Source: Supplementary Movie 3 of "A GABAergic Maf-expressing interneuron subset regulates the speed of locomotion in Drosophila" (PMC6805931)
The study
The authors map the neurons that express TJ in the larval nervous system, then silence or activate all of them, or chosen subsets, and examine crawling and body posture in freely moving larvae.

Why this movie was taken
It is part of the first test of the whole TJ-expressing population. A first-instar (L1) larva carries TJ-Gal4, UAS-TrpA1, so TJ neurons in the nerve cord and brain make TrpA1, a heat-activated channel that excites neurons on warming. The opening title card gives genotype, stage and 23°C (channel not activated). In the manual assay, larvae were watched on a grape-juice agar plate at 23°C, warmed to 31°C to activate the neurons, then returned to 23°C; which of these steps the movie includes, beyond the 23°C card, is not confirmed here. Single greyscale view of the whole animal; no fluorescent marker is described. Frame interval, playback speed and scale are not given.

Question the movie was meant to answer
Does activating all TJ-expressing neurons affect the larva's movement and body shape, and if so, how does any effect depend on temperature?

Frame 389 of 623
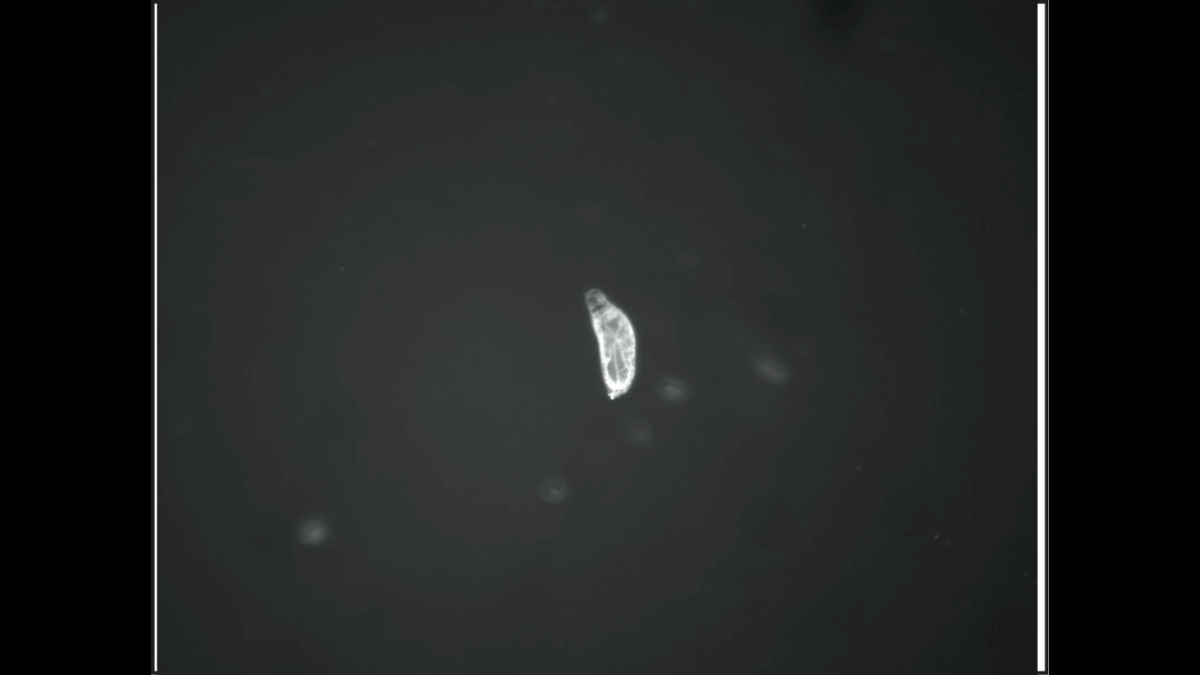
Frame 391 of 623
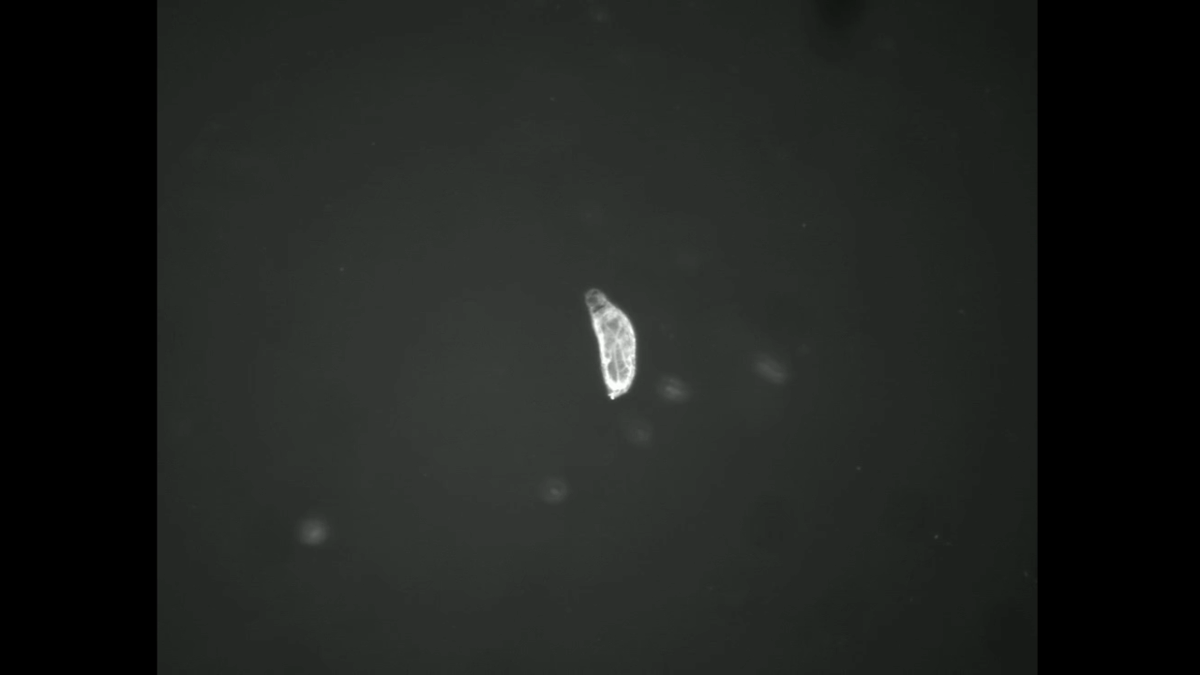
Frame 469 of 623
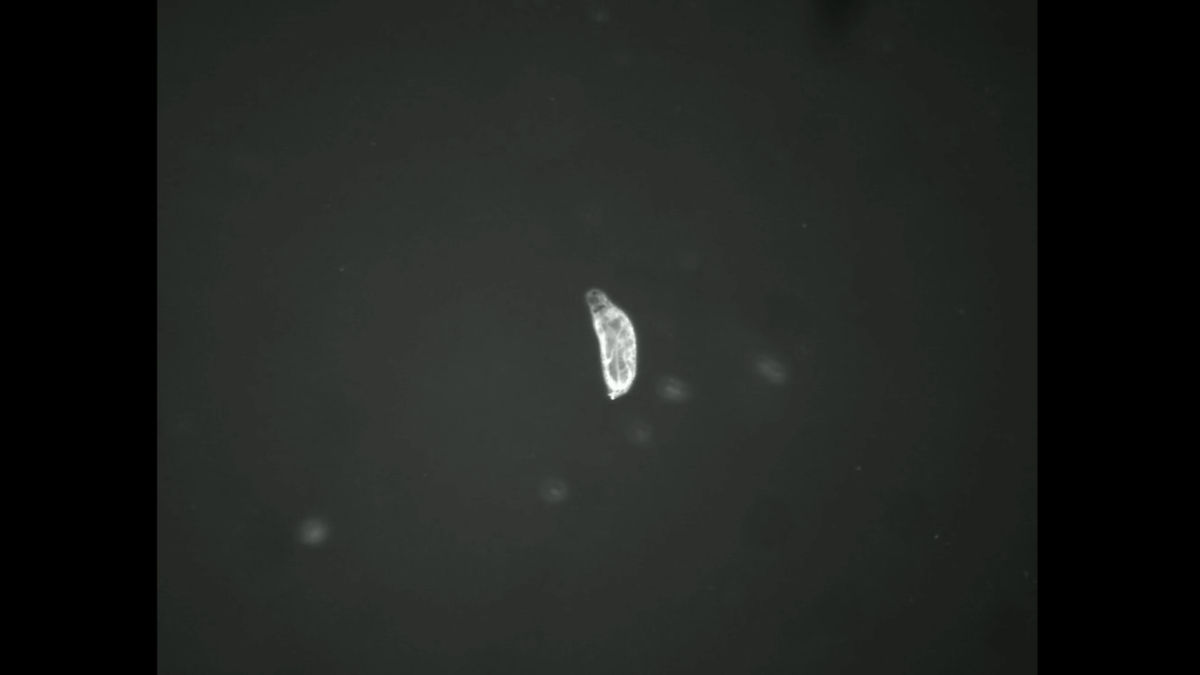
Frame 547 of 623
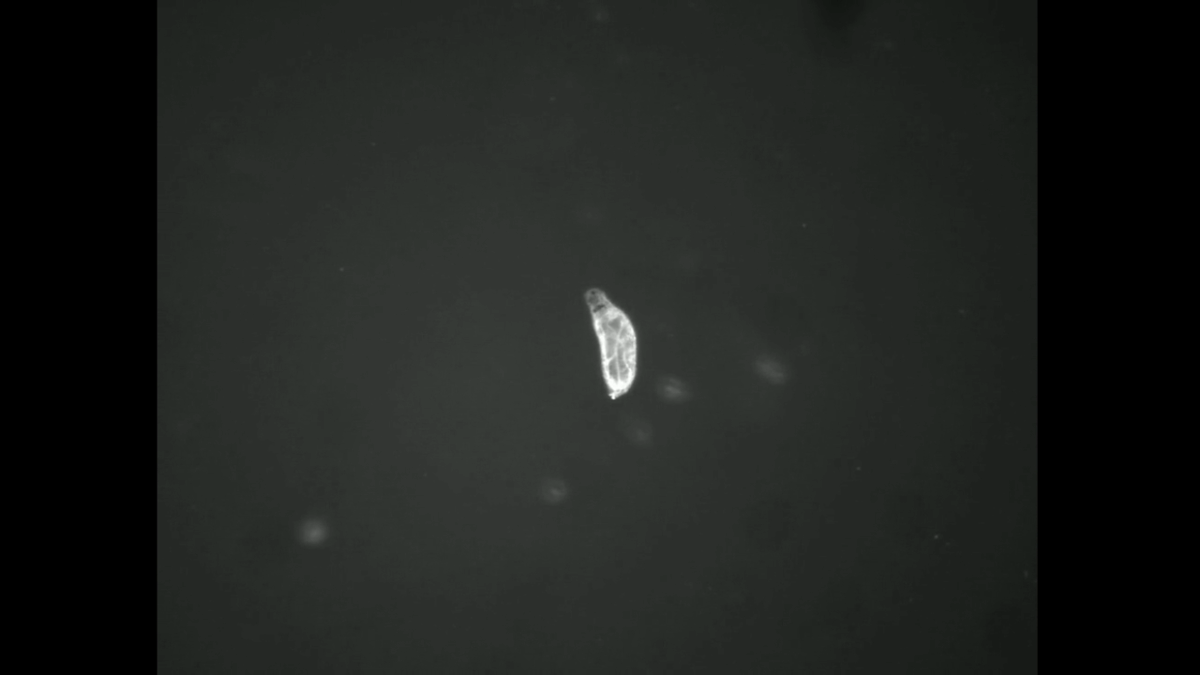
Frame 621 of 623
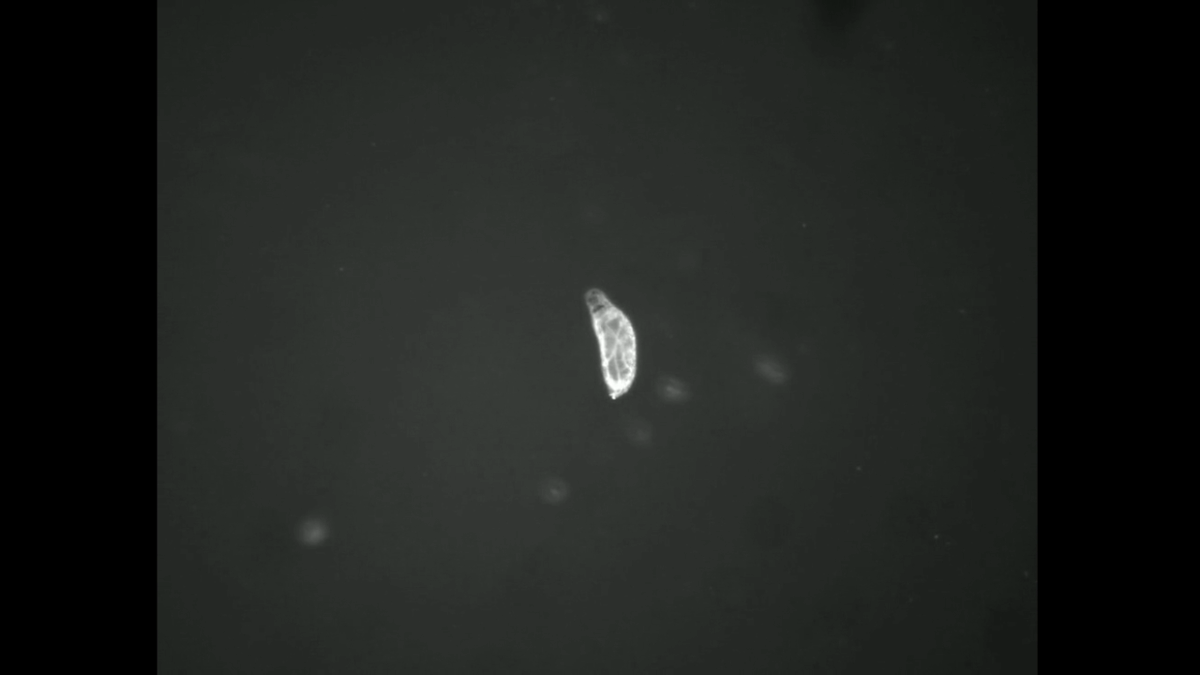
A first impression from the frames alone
A driver that should act on both sides gives a stable one-sided bend, possibly a ventral curl seen from the side. Seen: one flank stays convex, the other stays nearly straight or hollow, and the narrow end stays angled, with no relaxation. Established: TJ-Gal4 should excite left and right cells alike, so equal drive would not be expected to bend the animal sideways. Inference: the simplest symmetric explanation is stronger contraction of ventral than dorsal longitudinal muscles, or the reverse, in a larva that has tipped onto its side. That would mean the TJ population is biased along the dorsoventral axis and affects posture as well as speed. Alternatives are a lost left-right balance, or a turn frozen at onset, since the shape somewhat resembles the 23°C bend in frames 197–213. The movie does not resolve which face is shortened.

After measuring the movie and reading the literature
Paralysed larva holds a bend of unresolved plane
When all Traffic Jam neurons are switched on, the one larva filmed becomes short, stout and frozen in a fixed bend; which side of the body is shortened cannot be read from the movie, and a comparable larva in another movie freezes straight, so the bend may simply be the posture in which paralysis caught it.

Three tests the interpretation needs are missing: the onset of the bend is not filmed, dorsal and ventral faces are not identified, and there is only one larva at 31°C. What follows is limited to that.

The observation is confirmed. In 20 of 20 sampled frames the larva is 111-113 px long and 41-42 px at its widest, against 128-153 and 34-38 px while moving at 23°C, with a bend of 26-28° of constant sign. A second measure gives 42-47°. Body and background debris move less than a pixel. The 23°C turn reaches 32° or 34° on the same measures and then relaxes, so the 31°C bend is similar to, or on one measure larger than, a turn.

The ventral-curl reading is neither shown nor excluded. At 23°C, 18 of 18 frames show a tracheal line on each side of the midline. At 31°C, 7 of 7 time blocks show a line on or just concave of the midline, which disfavours a strict side view with the belly concave. Yet a stronger second line lies on the convex side in the same 7 blocks, so an oblique ventral tilt remains possible. The positive control was also weak: in the Movie 9 crescent a beaded line follows the convex flank in 9 of 9 segments, but peaks of similar strength lie near the concave edge. Dorsolateral contraction is open too.

The bend is not obligatory. In Movie 4 nerve-cord TJ neurons are targeted by another genetic route; that larva is immobile but straight (median 4°). So 1 of 2 TJ-activated L1 larvae on film is bent. Movie 4 uses partial recombination and an older larva, so it is an imperfect repeat. Fig. 2l shows mixed, changing shapes in nine L3 larvae.

The simplest account, at about even odds, is general tonic contraction that held this larva in an incidental bend. This cause is inferred.

The paper already reports reversible spastic paralysis with shortening and prints the bent silhouette in Fig. 1l without comment. It already reports dorsoventral posture effects of TJ subsets: a ventral crescent for cholinergic neurons, anterior lifting for glutamatergic neurons, dorsal-muscle contraction proposed for motoneurons. Clark et al. (PMC4938655) earlier described rigid paralysis, dorsal contraction and ventral contraction after TrpA1 activation. What remains is an undiscussed bend in one animal. Filming many larvae through warming, with tracheae or denticle belts in focus, would decide it. Interest is low.

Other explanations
(1) Ventral curl, side-on or oblique. For: cholinergic TJ neurons cause a ventral crescent; a strong line at -0.30 on the convex side in 7 of 7 blocks could be a trunk shifted towards the convex flank. Against: a strict side view should put both trunks in the convex half, whereas a long line runs on the midline or just concave of it in 7 of 7 blocks. The positive control is weak: in Movie 9 a beaded line sits at +0.76 to +0.82 near the convex flank in 9 of 9 segments, but equally strong peaks lie near the concave edge, so peak position alone does not discriminate and the trunk identification is by eye. So a strict side view is disfavoured, an oblique ventral curl is not excluded. About 0.20.
(2) Dorsal or dorsolateral contraction in a partly rolled larva. For: midline line plus branch to a concave-side node; TJ motoneurons contract dorsal muscles and glutamatergic activation lifts the anterior; Fig. 5h shows a curved, nearly static larva for the glutamatergic set. Against: second trunk unresolved; Movie 6 and Fig. 3l larvae with TJ motoneurons active keep moving. About 0.15.
(3) Circuit-level left-right imbalance. Not separable from an incidental bend with these movies; Movie 4 shows it is not obligatory. About 0.12.
(4) Imaging or splice artefact: sub-pixel stability and the same silhouette in Fig. 1l argue against. About 0.03.

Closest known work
PMC6805931 (source, opened): same phenotype; bend drawn in Fig. 1l without comment; dorsoventral posture effects already reported for TJ subsets. PMC4938655 (opened; Clark et al. TrpA1 screen) is the nearest other paper: 'rigid paralysis' with immobility, tonic contraction of all segments and shortening is the same phenotype, and dorsal and ventral contraction are separate categories with spectra of severity; differs in driver lines, and no fixed one-sided bend appeared in passages read. PMC5869015 (not opened, search abstract only): DnB neurons, body bending and rolling in escape, dynamic rather than frozen. Left as new: only an undiscussed bend in one larva.

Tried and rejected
Spiracle offset towards the concave side: confounded by the C-shape itself. First straightening of Movie 4 failed, redone; straightened Movies 9 and 12 are broken along the bend and their geodesic extremes (179°, 121°) are not relied on. Movie 9 was redone by polar unwrapping as a positive control; it came out ambiguous because peaks lie near both edges, so my first verdict that the tracheae contradict a ventral curl was narrowed to 'cannot tell'. The branch-to-node structure looks like one seen at 23°C, but whether it is the same larva or landmark is unknown. Handedness matches the 23°C turn (both to the viewed left), n = 1, given no weight. A check script crashed, redone as a check. A check crops cut off the head and were not used.

